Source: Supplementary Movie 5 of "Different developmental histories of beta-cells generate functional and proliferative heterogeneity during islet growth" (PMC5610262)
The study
The authors label zebrafish beta-cells according to when they formed, follow them as the primary islet grows, and measure their division and their calcium responses to glucose.

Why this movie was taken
It combines calcium imaging with a label for cell history. An islet from a 25 days post-fertilization Tg(ins:GCaMP6s); Tg(ins:CFP-NTR) fish was dissected, embedded in a fibrin gel and filmed live by confocal microscopy. Beta-cells are marked by CFP (cyan/blue). GCaMP6s (green) in beta-cells brightens when intracellular calcium rises. H2B-mCherry (red, nuclear) comes from mRNA injected at the one-cell stage; it is diluted at each division, so it is used to separate label-retaining cells from cells that have lost it. Single panel. The bath starts at 5 mM glucose (basal), then goes to 7.5 mM glucose, then 30 mM KCl, which depolarises cells as a control, all added without changing the solution; a printed label gives the condition. No clock is printed and the frame interval is not given. Scale bar 10 µm.

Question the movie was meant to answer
How does calcium in individual beta-cells, with and without the red nuclear label, behave under each condition?

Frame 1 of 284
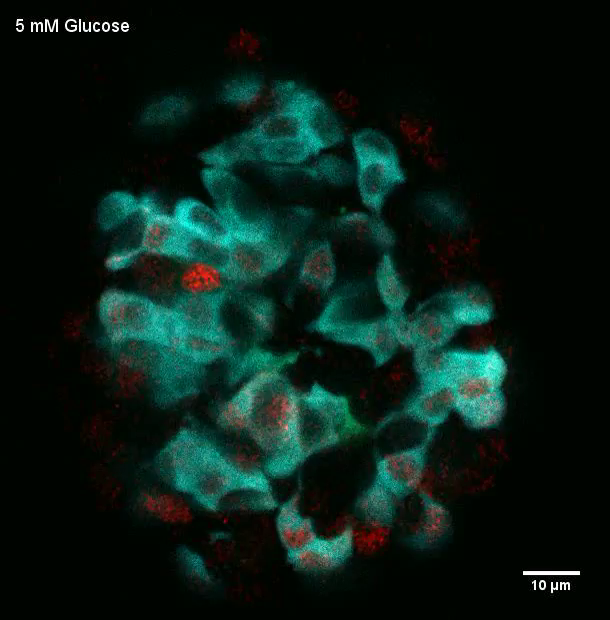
This is a primary islet: insulin-producing beta-cells, marked by CFP, pack against one another around unmarked gaps that probably hold other endocrine cells and vessels. A beta-cell senses glucose by metabolising it. In vertebrate beta-cells generally, rising ATP closes K-ATP channels, the membrane depolarises, voltage-gated channels admit calcium, and calcium triggers insulin release. GCaMP6s reports that calcium step. The shift to 7.5 mM glucose will test the whole pathway, whereas KCl will depolarise cells directly and show which ones still have working calcium entry and sensor.

The beta-cells differ in division history. Several carry H2B-mCherry in their nuclei, including a large cell near the islet centre and a pair at the lower edge, so their lineages have probably divided less since the one-cell stage. Others, such as those in the upper cluster, have nuclei with little or none. Some of the strongest label sits in CFP-negative nuclei, so retention alone does not identify a beta-cell.

At 5 mM glucose most beta-cells are at low calcium, with CFP dominating and little GCaMP6s signal. The exceptions are small central patches, clearest at the tapered end of a cell with a weakly labelled nucleus. One frame cannot say whether this is spontaneous activity or steady sensor fluorescence.

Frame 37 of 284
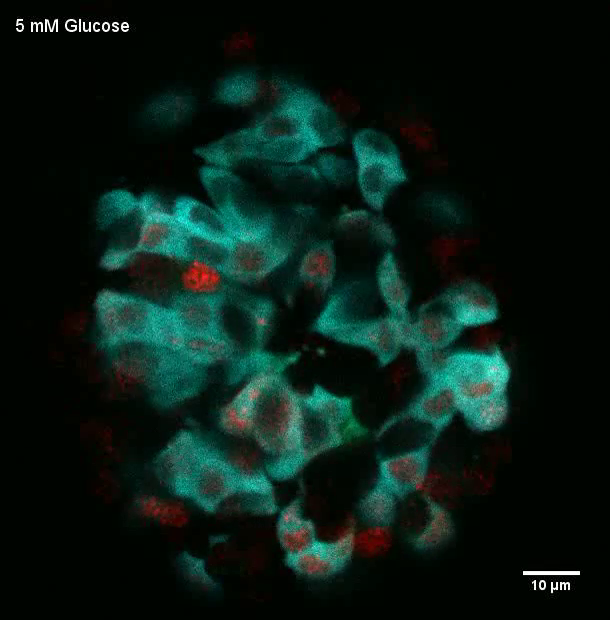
Two beta-cells fire spontaneously while the bath is still at 5 mM glucose, one strongly and one weakly. In the cell at the islet's lower-right edge GCaMP6s rises between frames 13 and 19, dips, peaks again by about 29 and is back near baseline by 37. The tapered cell of the upper cluster shows a weaker, shorter rise at about frames 20-24. The reversals argue for live calcium handling rather than damage, where calcium would probably stay high. The cells probably depolarised briefly and admitted calcium through voltage-gated channels, though release from internal stores could look the same. The lower-right cell carries some H2B-mCherry, but so few events say nothing about division history.

Their CFP-positive neighbours stay dim, so neither rise visibly spreads and coupling appears weak at basal glucose. The central GCaMP6s patches barely change, which favours steady sensor fluorescence or sustained calcium over repeated firing. H2B-mCherry in the large central cell dims by up to a third, probably from focus, but stays well above the upper cluster, so that cell is still best read as label-retaining.

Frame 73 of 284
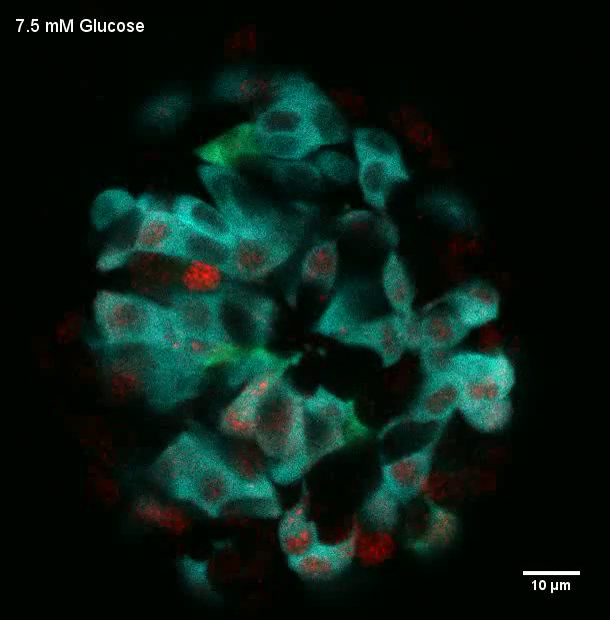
Glucose has been raised to 7.5 mM, but so far only a few beta-cells show calcium activity and the islet does not respond as a unit. The tapered cell of the upper cluster is bright at frame 73, yet it also fired at frame 43, still in 5 mM, and was quiet between. The lower-right cell likewise repeats, bright at frame 43, moderately at 55 and faintly at 73. These two were therefore already excitable, and their present activity cannot be credited to glucose.

The better candidate is beside the central gap, where GCaMP6s signal extends along a beta-cell by frame 61 and persists through 73. This fits K-ATP closure and sustained calcium entry, and revises my view of that patch as steady; the patch across the gap still barely changes.

Most CFP-positive cells stay dim, with or without H2B-mCherry. Glucose may still be diffusing through the gel, or these cells may have higher thresholds; KCl will test their calcium entry.

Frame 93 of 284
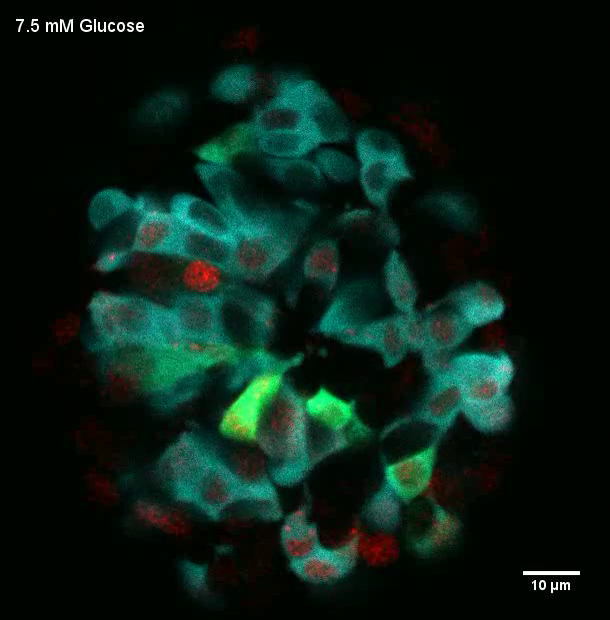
Glucose is now recruiting beta-cells one by one. A beta-cell bordering the central gap switches on between frames 76 and 80, a cell near the lower-right edge by frame 83, and a third, across the gap from the first, brightens more slowly from about 81 to 90. All three stay high through frame 93, unlike the brief basal transients. This fits K-ATP closure crossing a firing threshold, then sustained calcium entry, although without a basal plateau for comparison, spontaneous activity is not excluded.

The beta-cell between the first and third responders stays dim, and the second to fire is farther away, so this is not a simple wave spreading through contacts. Differing metabolic thresholds or glucose arrival probably set the order.

The first two responders carry H2B-mCherry while the third shows little, and many labelled cells remain silent, so label alone does not predict response. The tapered upper cell, active already in 5 mM, fires again from about frame 89.

A large cell left of the gap rises weakly by frame 93. The adjacent patch I called sustained dimmed around frames 79-85, weakening that reading.

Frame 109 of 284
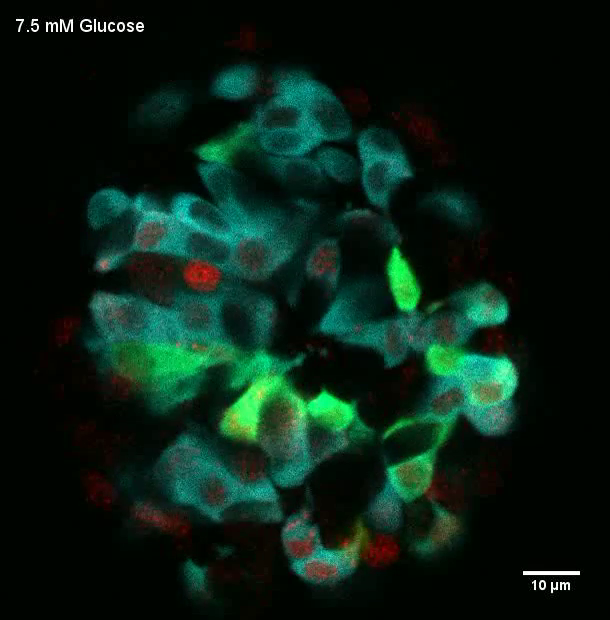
Recruitment by glucose now spreads to the right flank, while the earlier responders hold high calcium rather than cycling back. There the spindle-shaped beta-cell starts rising at about frames 101-104 and is bright by 106, when a small round cell also switches on. By 109 a cell touching the round one brightens, and the cell at the flank's outer tip may be starting.

This clustering weakens the picture of purely independent cells. Gap-junction current could bring a near-threshold neighbour to firing, but isolated zebrafish islets have been found poorly coupled (PMC6300091, PMC6546968) and cells between the spindle and round cells stay dim, so similar thresholds or local glucose arrival fit at least as well.

Beside the second responder, a thin cytoplasmic rim around an unlabelled centre gains GCaMP6s signal from frame 96. A CFP-poor process beside the labelled pair at the lower edge begins to rise from about 106, while the pair itself stays quiet. The large cell left of the gap climbs steadily, making its weak rise a genuine, slower response.

New responders include cells with some H2B-mCherry and others with little. Apart from the tapered cell, most upper-islet cells of both kinds remain silent, so location currently separates responders more clearly than label.

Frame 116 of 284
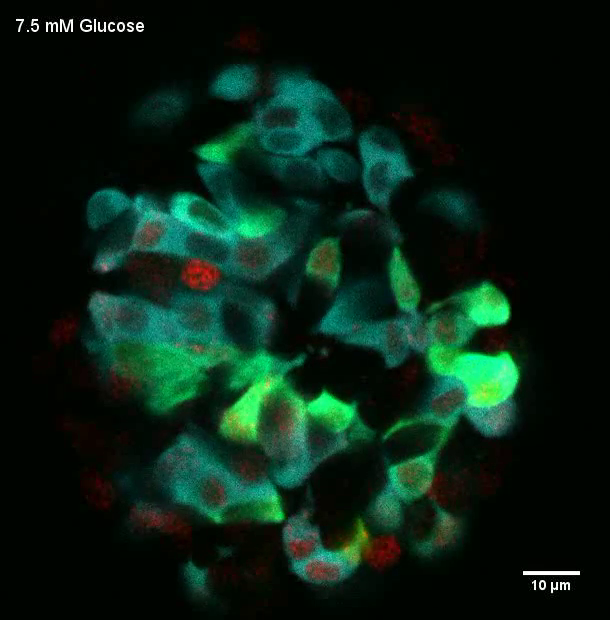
Glucose recruitment now accelerates and reaches several separate parts of the islet almost together. On the right flank, the beta-cells touching the round responder climb steeply from frame 109 to near-maximal GCaMP6s by 113, and the outer-tip cell rises with them, close behind. The labelled cell beside the tip cell begins to rise by 116; a local threshold shared with its neighbours could explain this, as could weak coupling.

By 113, a labelled cell above the central gap and two cells in the upper-left group with little visible H2B-mCherry have also switched on. At 114 a wedge-shaped cell tucked under the lower-left beta-cell starts one of the steepest rises in the islet, while that large lower-left cell stays dim. My emphasis on location therefore weakens. Such distant, near-simultaneous onsets favour a common glucose drive, although out-of-plane contacts could link them.

The spindle cell dims from 110, and the second responder fades more modestly, so not every response is a held plateau as I suggested. Channel inactivation, repolarisation or calcium pumping could lower calcium. Beneath the large left cell, an adjoining region brightens, probably a neighbour. The process beside the lower pair keeps climbing; the pair's cell bodies do not. Most of the top cluster remains silent.

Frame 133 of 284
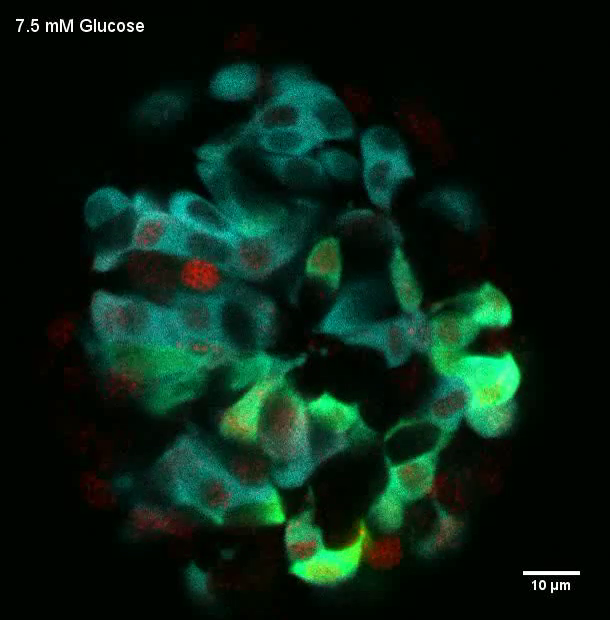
Glucose now recruits the H2B-mCherry-labelled pair at the lower edge, while the upper-left cells return to rest. The lower cell of the pair stays quiet until frame 127, rises by 130 and is near-maximal GCaMP6s by 133, when its labelled partner also starts to brighten. The CFP-poor process beside them had already been climbing for about 20 frames, so the pair was not the first to fire here. The order could reflect current passing between neighbours, but similar lineage and glucose thresholds could produce it too. Either way, retained label does not prevent a response; this pair simply joined late.

The two upper-left cells fade over the same interval, as does the tapered cell of the upper cluster. Theirs were transients, so my "switched on" overstated those responses. They probably repolarised and pumped calcium out. The labelled cell above the gap still holds its signal.

On the right flank, the labelled cell beside the tip cell is bright by frame 119, and the cell below the bright outer one rises from 119 to 130. The spindle cell recovers part of its signal at 118-130 and then falls. Most of that group stays high, with dimming at the tip by 133. The wedge cell below the lower-left cell also stays high, and the small cell below the second responder, rising since about 113, is clearly bright by 133. Sustained activity therefore now sits mainly in the lower and right islet.

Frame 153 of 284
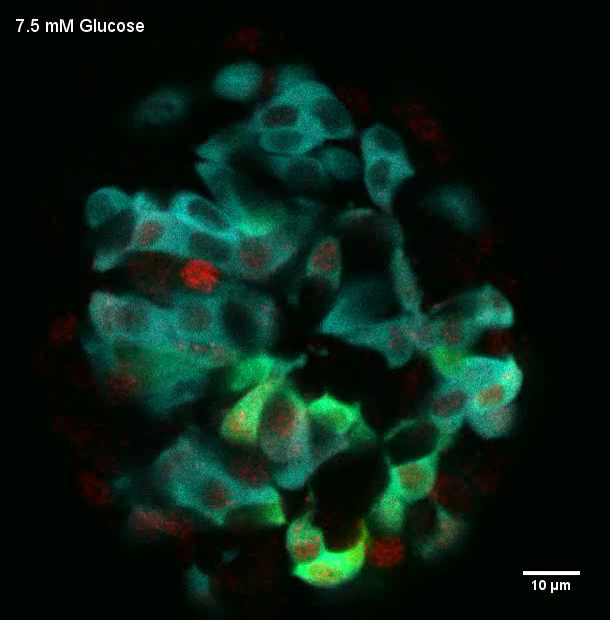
The right flank is now ending its glucose response while 7.5 mM glucose is still present, so calcium there rose and fell as a long transient. GCaMP6s fades gradually across several touching beta-cells, from bright at frame 133 to largely CFP-dominated by 150-153. Only a small cell in their midst, probably the round early responder, stays clearly elevated. The shared decline fits a common signal or some coupling between neighbours, but similar intrinsic timing would look alike. Closing calcium channels and continued pumping would lower calcium; bleaching is unlikely because other cells stay bright.

The spindle cell, the labelled cell above the central gap and the slow large left cell also fade, so the left cell's climb was reversible too. By contrast, the responders bordering the gap hold high calcium, as does the lower cell of the labelled pair; its partner peaks near frame 146 and is already easing. Labelled cells thus include both sustained and ending responses. One of the two upper-left cells, quiet since about frame 134, starts a second transient by 153.

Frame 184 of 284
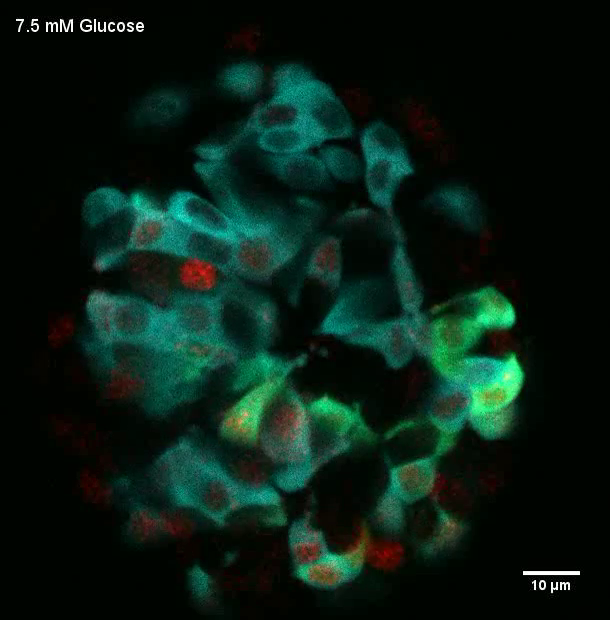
The right flank fires again under unchanged 7.5 mM glucose, so what I called the end of its response was a pause between calcium episodes. Its cells stay quiet from about frame 163 to 179. Within about three frames, from 181 to 184, GCaMP6s rises in the outer-tip cell, a labelled neighbour, the round cell and the labelled cell below them. This near-joint onset after a shared, slower decline shows that the group is coordinated. Weak electrical coupling could do it, but isolated zebrafish islets have been found poorly coupled and lacking detectable connexin 35 (PMC6546968), so a paracrine signal or matched rhythms are real alternatives. An adjacent labelled cell stays dim, and the large cell above the labelled one, near-maximal in the first episode, does not join, so any coupling would be selective.

The thin-rimmed cell beside the second responder dims around 163-169 and recovers by 179, just before the flank fires. It could pass a signal there, but order alone cannot prove that.

Cells bordering the central gap hold high calcium. The large left cell fires once more, peaking near frame 160 and fading by about 175. The labelled pair winds down, the upper partner's signal low by about 158 and the lower fading by 184. The upper-left cell's flicker ends by about 158. Labelled cells thus sustain, repeat or stop, and most of the upper islet stays silent.

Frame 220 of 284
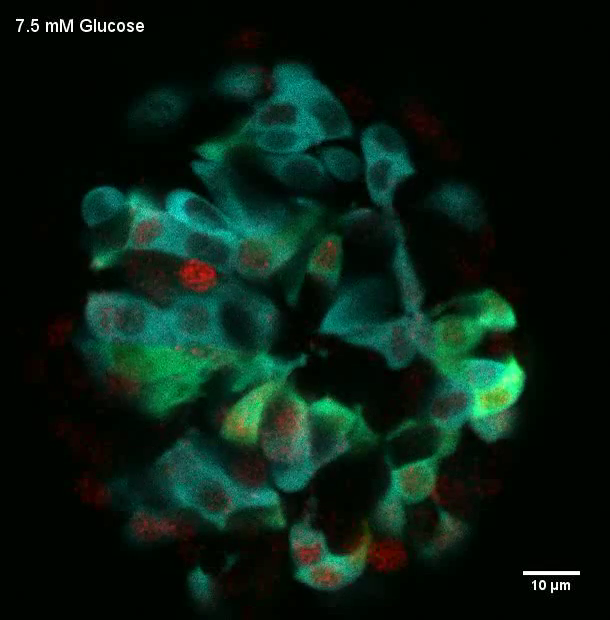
Under steady 7.5 mM glucose, beta-cells that had gone quiet fire again, so repeated calcium episodes now appear in several parts of the islet. The H2B-mCherry-labelled pair stays low through frame 196, then both cells carry high GCaMP6s by 202-208, fade together by 214 and are near baseline by 220. My "winds down" was therefore only a pause. The CFP-poor process beside them and the wedge cell under the lower-left beta-cell peak in the same window, near 203-206. Their first episode was staggered, but this shared rise and fall fits local coordination, by weak coupling or a common drive.

The large left cell's region climbs again from frame 190 and holds to 220, a slower rhythm. The labelled cell above the gap and the tapered upper cell reactivate by 202, while a cell at the upper-left edge peaks near 190 and decays. The central cell with a tapered end and weakly labelled nucleus fires for the first time from about 201, fading toward 220. These staggered onsets suggest local oscillators, probably set by K-ATP and calcium-channel feedback, rather than one islet-wide pacemaker.

Gap-bordering responders and the right flank stay active; most of the top cluster remains silent. Labelled and weakly labelled cells both repeat, so label still does not predict behaviour.

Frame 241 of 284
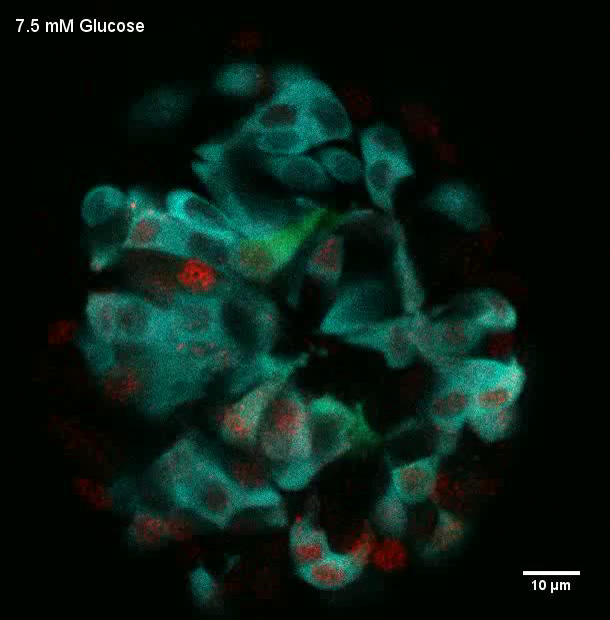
Calcium episodes end almost together across much of the islet while the bath is still labelled 7.5 mM glucose. From about frame 221 to 227 GCaMP6s falls through half of its last peak in the right flank, the large left region, the labelled cell above the gap, the tapered upper cell, the thin-rimmed cell and both gap-bordering responders; the second responder follows by about 231. Most are near baseline by 231-234. CFP persists, so loss of focus is an unlikely cause. These cells probably repolarised as K-ATP or calcium-activated potassium channels reopened, and then pumped calcium out.

The first gap-bordering responder also declines by 241, so its apparent plateau was a very long episode; the third falls nearly as far and remains only slightly elevated. Against this trend, the central cell with a tapered end and weakly labelled nucleus fires again from about 231-234 and stays bright, and the upper-left edge cell stays raised until about 240, arguing against general bleaching or glucose loss.

Cells that started at different times and do not touch stopped within a few frames of one another, which tempers my emphasis on purely local oscillators. A shared metabolic change or a diffusible islet signal could stop them together; coupling through unseen contacts is less likely over such distances. Labelled and weakly labelled cells both fall silent.

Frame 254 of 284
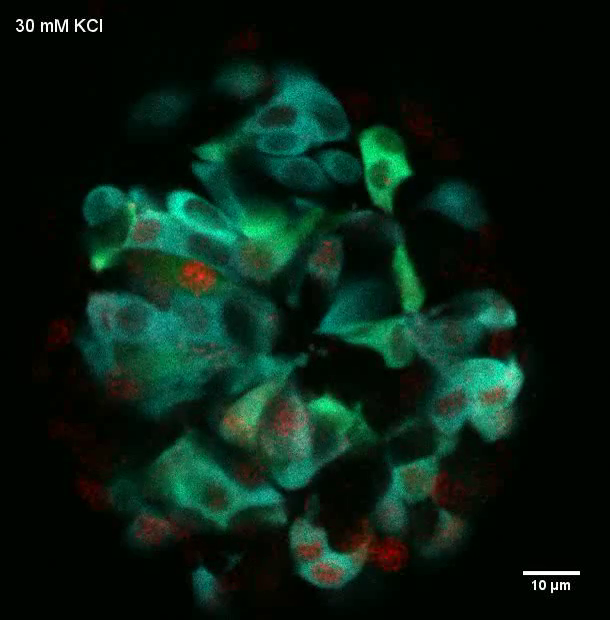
Calcium is rising again in scattered cells as potassium is added, and the first entry is patchy. A thin cell at the upper-left edge brightens from about frame 243, so that rise probably belongs to glucose. By 248-250, just before the label changes to KCl at 251, GCaMP6s jumps in the beta-cell profile beside the top cluster, in a patch next to the central tapered cell and, faintly, in the elongated cell below that profile. The switch falls too close to tell a glucose episode from early KCl, but near-simultaneous onsets in separate cells would fit potassium arriving slightly ahead of the label.

After the change, the elongated cell climbs further by 252-254. This is the spindle cell, which fired early in 7.5 mM glucose and then stayed silent for over 100 frames. The cell at its lower end, quiet until now, brightens by 254. Potassium diffusing through the gel or current between neighbours could give this order. The lower-left cell also rises, and the gap-bordering responders recover.

The CFP-poor cell with the strongly labelled nucleus gains faint GCaMP6s by 254, suggesting it may be a beta-cell, though out-of-focus light is possible. Most of the top cluster, the labelled pair and the flank's tip remain low. The pair and the tip have already admitted calcium in glucose, so only the top cluster's calcium entry is still untested.

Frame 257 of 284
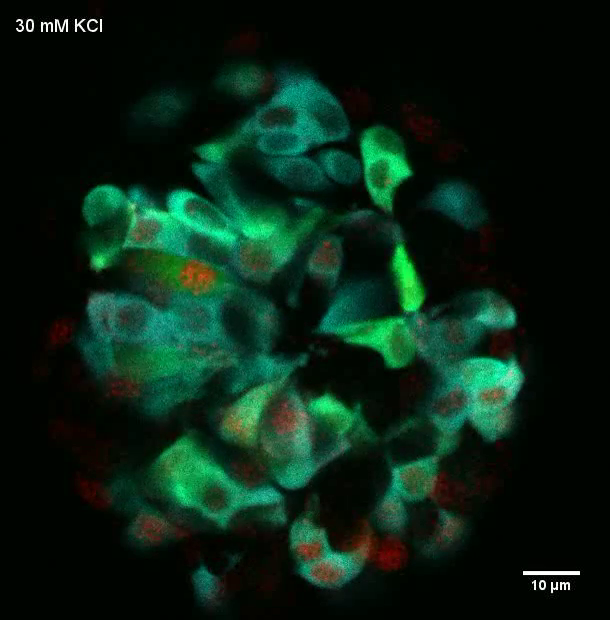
Direct depolarisation is now opening calcium entry in beta-cells on opposite sides of the islet, as expected when raised external potassium shifts the membrane potential without needing glucose metabolism. The elongated cell below the profile beside the top cluster climbs most, becoming intensely GCaMP6s-bright by frame 257, and the cell at its lower end rises with it. The lower-left cell brightens steadily, the gap-bordering responders and the large left cell recover, and the upper-left round cell and its ring-shaped neighbours gain signal too. Such separated, parallel rises favour potassium arriving from the bath over spread through contacts alone, though coupling may help locally.

The CFP-poor cell with the strongly H2B-mCherry-labelled nucleus keeps gaining GCaMP6s along its own body. This makes out-of-focus light less likely and supports a beta-cell with weak CFP expression, retained label and working calcium entry.

The top cluster, the labelled pair and much of the right flank still change little. For the pair and flank this must be delay, since both admitted calcium strongly in 7.5 mM glucose; slow potassium access or slower channel recruitment could explain it. Only the top cluster's capacity remains untested.

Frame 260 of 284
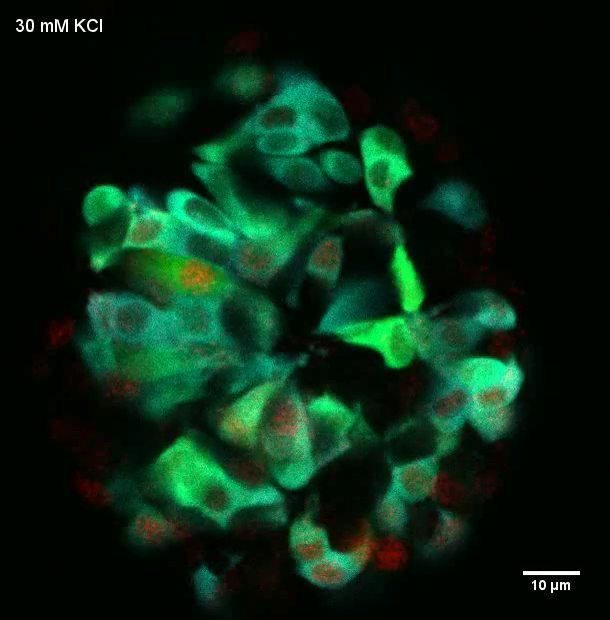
Potassium is now drawing in the top cluster, the beta-cells that mostly stayed silent in 7.5 mM glucose. GCaMP6s rises gradually through frames 258-260 in the large cells there, in the small oval cells beneath them and in the faint cell at the upper-left margin. Depolarisation can therefore raise calcium in these cells, so slow access, not defective entry, probably explains their earlier lag. Their silence in glucose more likely arose upstream, through lower glucose metabolism or K-ATP channels that stayed open, although limited glucose arrival is still possible.

The rise is shared by the cluster's weakly labelled cell and its neighbours with no visible H2B-mCherry, so label does not separate them here. The CFP-poor, strongly labelled cell, the lower-left cell and the triangular cell beside the gap also keep climbing, and the large left cell that fired repeatedly in glucose is already most of the way up.

Recruitment remains uneven. The isolated cell at the upper-right edge stays CFP-dominated, and the row of cells directly above the large left cell, silent in glucose, has only begun to rise. In the labelled pair the upper partner is about half-risen while the lower one lags.

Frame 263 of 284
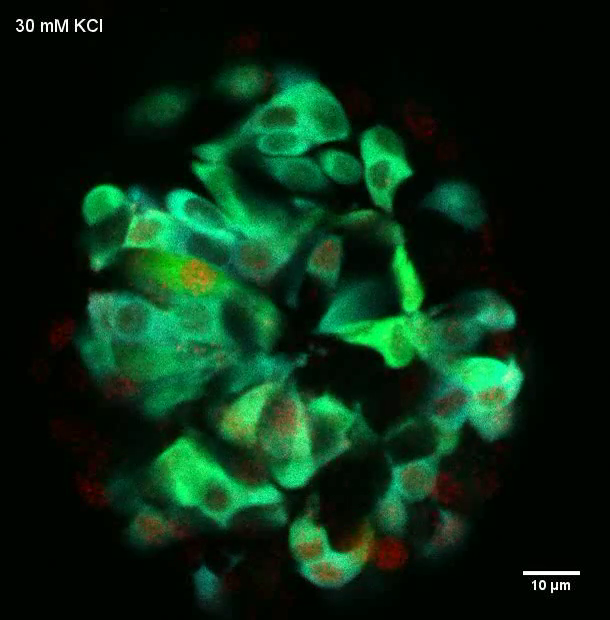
Potassium depolarisation now takes firmer hold in the top cluster, whose large beta-cells climb smoothly and together from frame 260 to 263 until GCaMP6s outweighs CFP in their cytoplasm. The small oval cells beneath rise less steeply. This gradual, shared ascent fits potassium building up around the cells and opening more voltage-gated calcium channels, and strengthens the view that these glucose-silent cells have working calcium entry. Gap junctions could help synchronise them, but a common stimulus is enough.

The thin cell process arching over the central gap also gains signal, as does the H2B-mCherry-labelled pair at the lower edge, more modestly. The isolated upper-right cell begins to shift too, so its lag now looks more like slow access or weak recruitment than failure. Cells with and without visible nuclear label thus join the same rise.

The first KCl responders have stopped climbing: the profile beside the top cluster eases slightly, perhaps because channels inactivate or pumps catch up, while the elongated cell below stays very bright.

